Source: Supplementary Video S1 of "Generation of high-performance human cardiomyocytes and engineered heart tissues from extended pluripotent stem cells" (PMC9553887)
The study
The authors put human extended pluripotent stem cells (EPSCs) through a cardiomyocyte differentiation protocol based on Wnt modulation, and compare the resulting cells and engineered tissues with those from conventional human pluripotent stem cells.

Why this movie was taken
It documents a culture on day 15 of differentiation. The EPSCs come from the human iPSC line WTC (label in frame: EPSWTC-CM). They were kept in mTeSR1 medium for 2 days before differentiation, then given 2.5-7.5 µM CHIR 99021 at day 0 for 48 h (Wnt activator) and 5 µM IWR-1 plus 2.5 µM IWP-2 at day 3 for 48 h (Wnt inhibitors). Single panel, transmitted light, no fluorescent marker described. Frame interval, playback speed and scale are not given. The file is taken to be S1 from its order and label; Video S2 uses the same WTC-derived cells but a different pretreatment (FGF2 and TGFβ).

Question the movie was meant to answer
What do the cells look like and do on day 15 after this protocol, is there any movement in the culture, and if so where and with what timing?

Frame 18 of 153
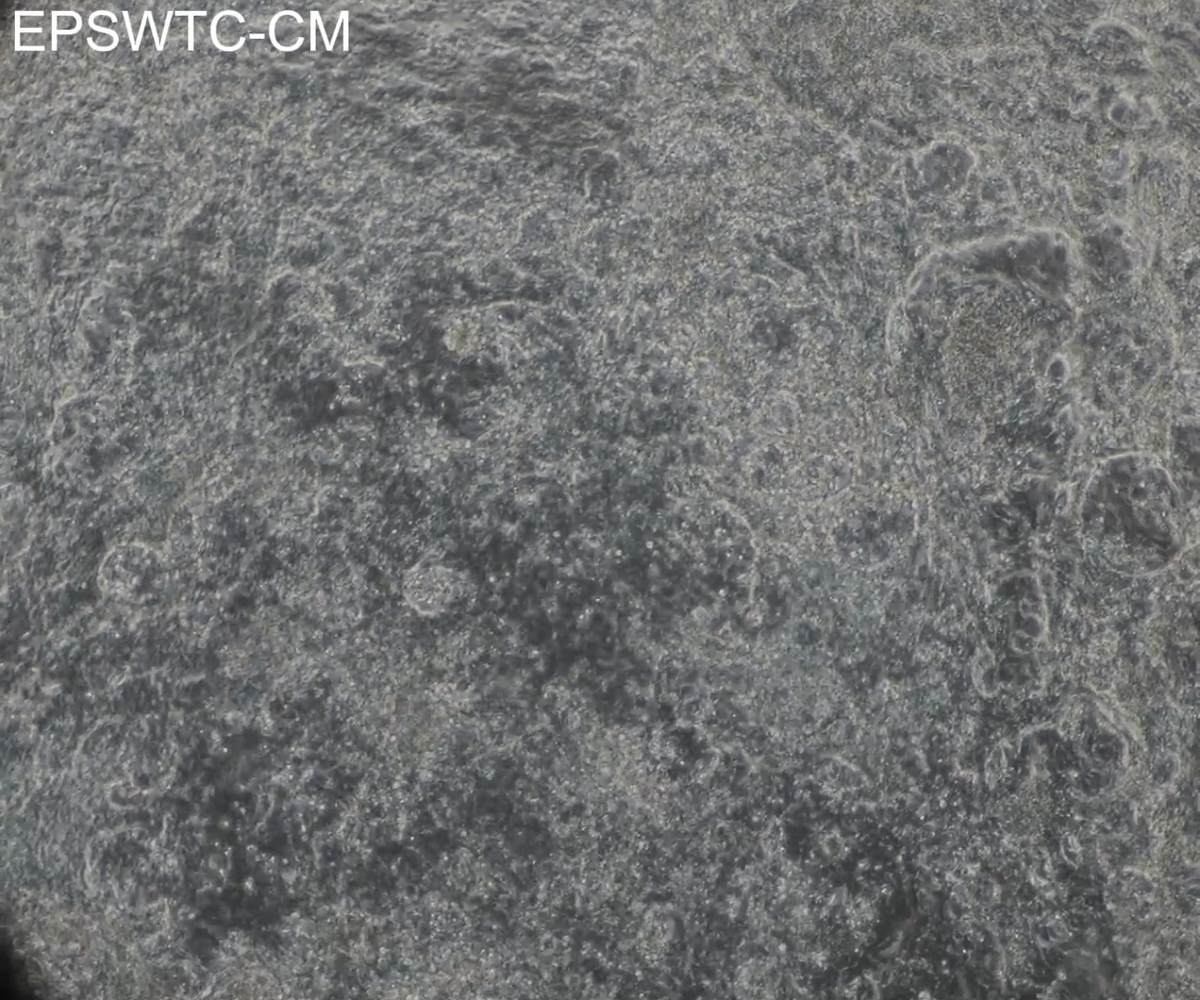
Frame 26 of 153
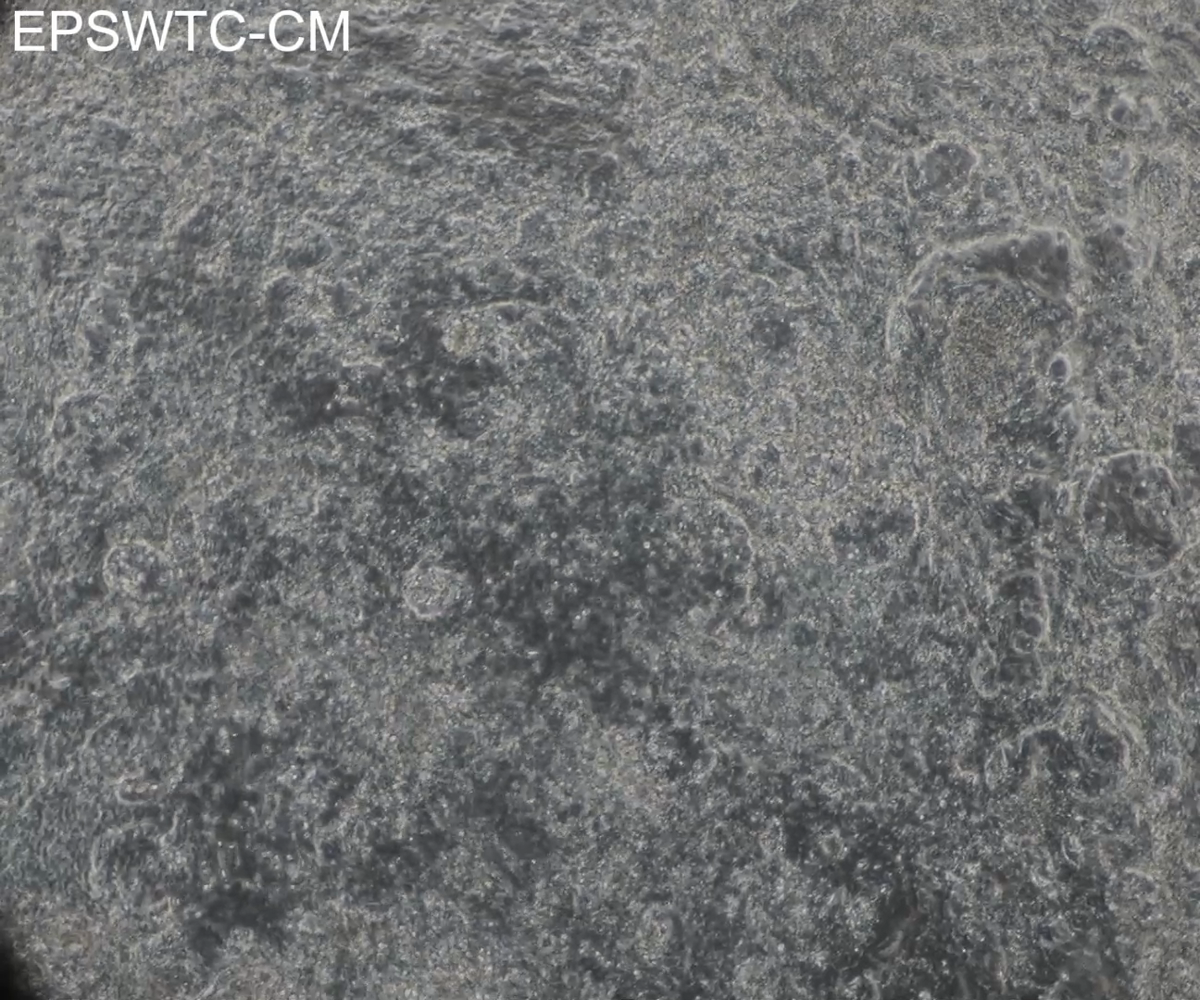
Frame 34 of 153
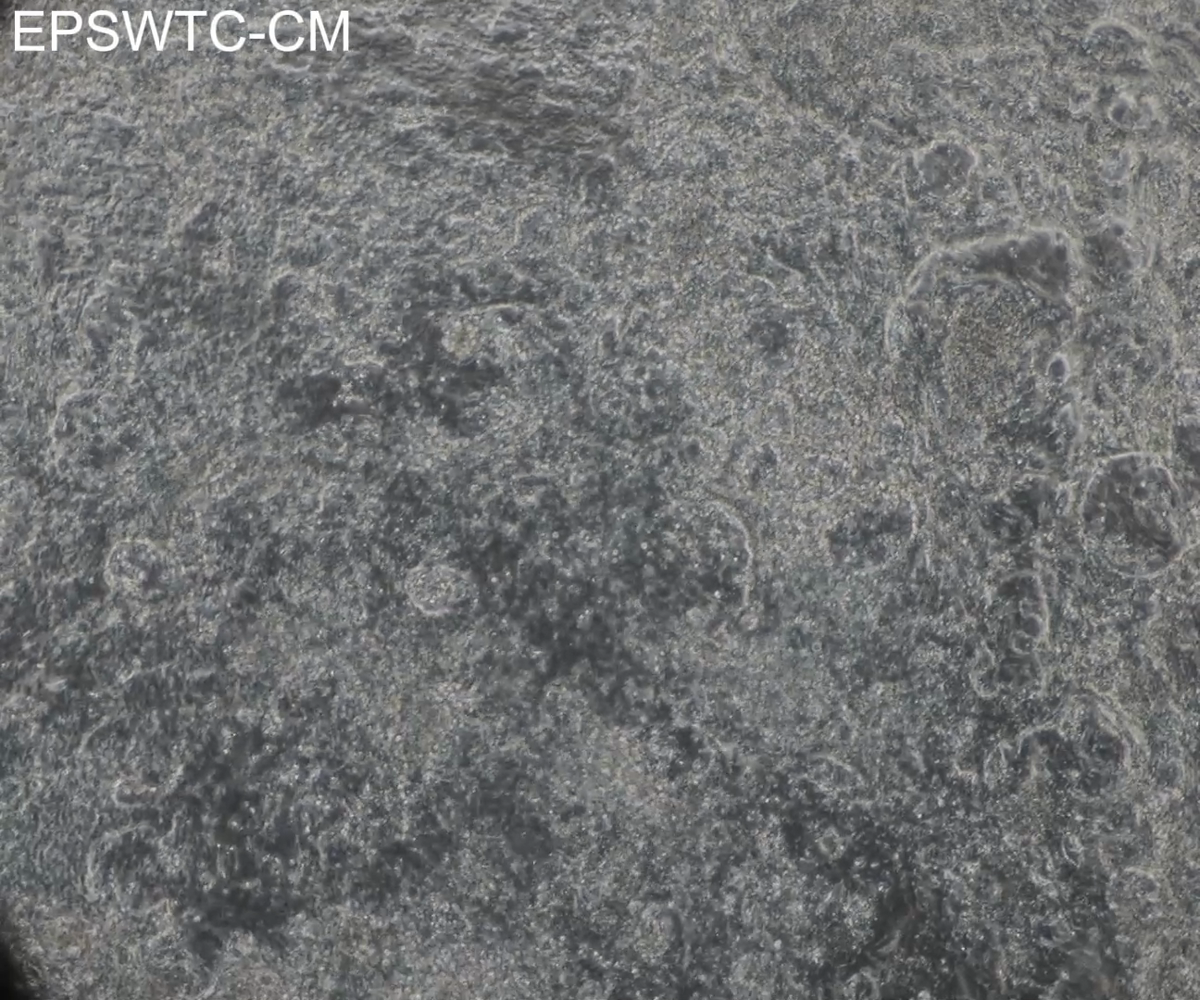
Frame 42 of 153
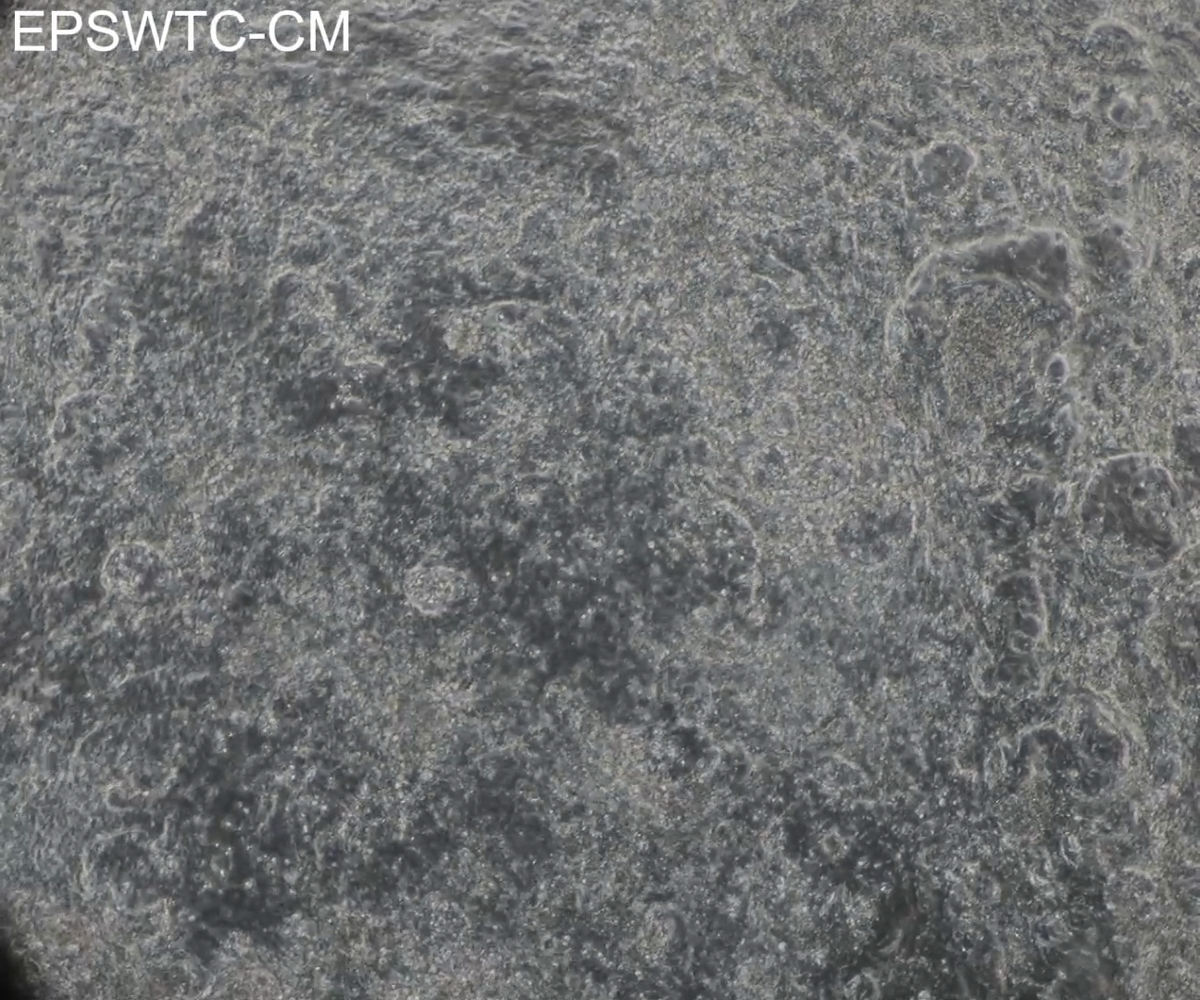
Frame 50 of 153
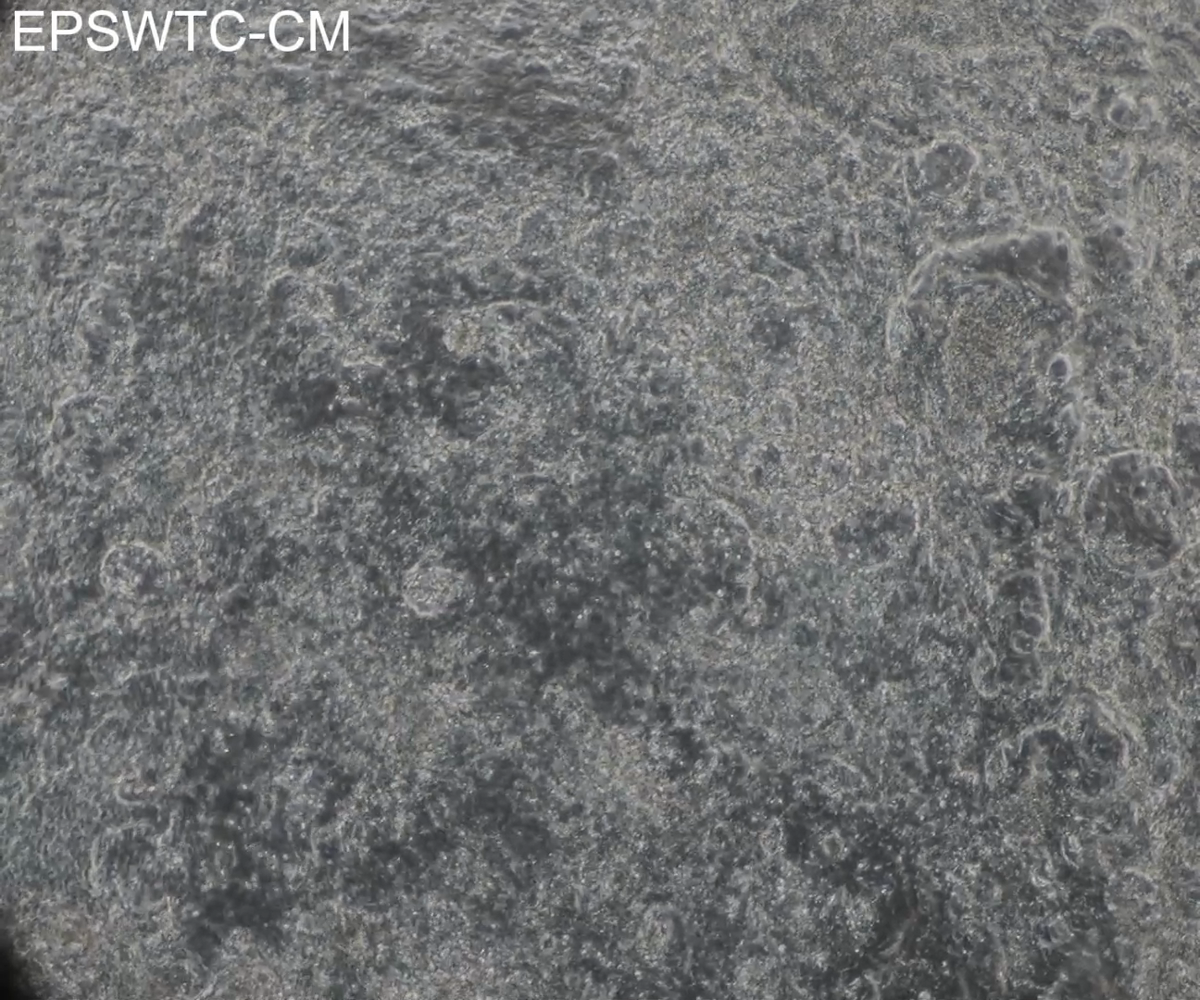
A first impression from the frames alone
Contraction crosses the sheet as a slow wave that takes most of a beat interval. Seen: in the second beat the regions are most shortened in the order fold (frame 21), vesicle (25), cluster (30), dark area (33), border (38), far patch (42). The interval is about 27 frames, so the crossing takes nearly 80% of a cycle. The same order recurs in every later beat, and a new beat enters as the old one reaches the far patch. Established: well-coupled cardiomyocytes normally contract almost together over one microscope field, while immature excitability, sparse gap junctions or intervening non-muscle cells slow conduction. Inference: this day-15 sheet conducts slowly for its beat rate. Its regions therefore pull against one another and the sheet has no common rest. Beating alone would not reveal this.

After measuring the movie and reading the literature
Heart-cell sheet beats as a slow wave
In two of three filmed day-15 sheets of human heart muscle cells, the contraction does not happen everywhere at once but sweeps across the picture as a wave that takes most of a beat, so the next beat starts at one side about when the last one reaches the other.

Well-connected heart muscle cells contract almost together over a millimetre. This day-15 culture does not. Tracking image texture and computing local shortening reproduces the first reader's sequence nearly to the frame: fold 19, vesicle 25, cluster 30, dark area 34, border 39, far patch 41. The order is the same in 5 of 5 beats. The trip takes 22 frames of a 27-frame interval in four of them; the fifth, 17 frames, spans an apparent loss of about four frames near 108-111. A planar wave of about 1000 pixels explains 92% of the phase across the field.

What has not been tested comes first in any interpretation. Motion is not voltage. No pacing, calcium imaging or staining of these fields exists, so slow conduction is an inference, and a phase wave among loosely coupled pacemaker cells or re-entry from outside the frame remains open. Cause is untested.

Of the other two sheets, one (S2, same line, another pretreatment) shows an even cleaner wave (R2 0.96). The other (S3, from the H9 line) is out of step but patchy (R2 0.47), so the clean wave holds in 2 of 3 sheets. Bundles in S4 move together at 27 of 28 points, but a tethered bundle must do so mechanically; this only shows that the tracker can report synchrony. A simplified simulation of synchronous, uneven contraction gives plane-wave coherence of 0.43-0.55, against 0.88 in S1, 0.94 in S2 and 0.77 in S3. Plain frame differencing shows the slant but explains less variance, 53% in S1 and 28% in S3.

Supplementary Fig. S1h matches the S2 field and carries a 200 um bar, giving about 1.28 um per pixel from hand-paired landmarks. The S2 wavelength is thus about 1.3 mm whatever the playback speed; S1 needs the same magnification. At an assumed 30 frames/s the speed is about 1.3-1.45 mm/s, against 2.5 cm/s in the authors' paced patches, a different, reseeded tissue.

The paper uses the movies as proof of beating and scores beating area; I found no account of the wave in the text or in Figs 1, S1, S5 and S6. Figs S2-S4 were not viewed. The nearest paper opened, PMC7511828, reports motion-derived contraction waves in hiPSC sheets conducting over 100-fold faster. What remains new is the size of the delay in an undissociated day-15 dish. No conventional stem-cell sheet was filmed, so nothing here is specific to extended pluripotent cells. Immature conduction is a known kind of behaviour; this is a clear instance that deserves voltage mapping.

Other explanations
1. Phase wave among weakly coupled pacemaker cells (about 25%). For: a common period with a smooth phase gradient. Against: nothing decisive; the same order in 5 of 5 beats fits both. Needs pacing or voltage mapping.
2. Re-entry with its core outside the frame (about 25%, a source and so compatible with slow conduction or not). For: nearly one wavelength is always in view. Against: no isolated phase singularity in S1 (one cancelling pair in a low-strain corner) or S2 (none). A focal source fits equally.
3. Synchronous excitation with uneven mechanical delay or passive stretch (about 10% for S1/S2; a leading candidate for S3). For: PMC9299844 shows multiphasic, delayed motion on rigid plastic; PMC7511828 shows contraction order departing from electrical order. Against: the smooth near-full-cycle gradient, and the simplified simulation.
4. Playback or editing (at most 5%): cannot change delay as a fraction of interval, though it makes speed uncertain.
5. Rolling shutter or compression (<2%): wave direction differs between S1 and S2 and the delay is 22 frames.

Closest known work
Nearest opened: PMC7511828 (passages): contraction waves from phase-contrast motion vectors, with electrodes, in hiPSC-CM sheets over 1,365 um. Same: motion-derived waves in a similar field. Differs: older purified cells conducting at 0.19-0.23 m/s, over 100-fold faster than the estimate here; contraction order did not follow excitation in spontaneous beats. Left as new: a delay of about 80% of the beat across one field in undissociated day-15 cultures.
PMC9299844 (opened, passages): mechanically complex and delayed contraction on rigid substrates; spreads of tens to about 150 ms, not a full cycle.
PMC7210299 (opened, passages): optical mapping during differentiation, including days 10, 12 and 15 after transfer, with delays between clusters; replated tissue. No speed near 1 mm/s seen in the passages read.
PMC7070090 (opened, passages): re-entrant waves in hiPSC-CM rings.
PMC10487143 (opened by keyword, no speeds returned). PMC4585316 (search abstract only): slow conduction in mixed strands.
The search covered only 6 queries of open-access titles and abstracts; slow waves in early cultures may well be published elsewhere.

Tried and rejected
Stage drift or shake: right-hand areas nearly still. A truly early later beat: intervals shorten in all regions at the suspected frame loss. A rotor inside S1: only a cancelling singularity pair. S3 singularities: many on low-fit seams, not trusted. Full 1.68-cycle range in S1: edge-dependent, not used. Synchrony misread as a wave: argued against by simulation; the S4 control is weak for this. EPSC-specific effect: not testable.

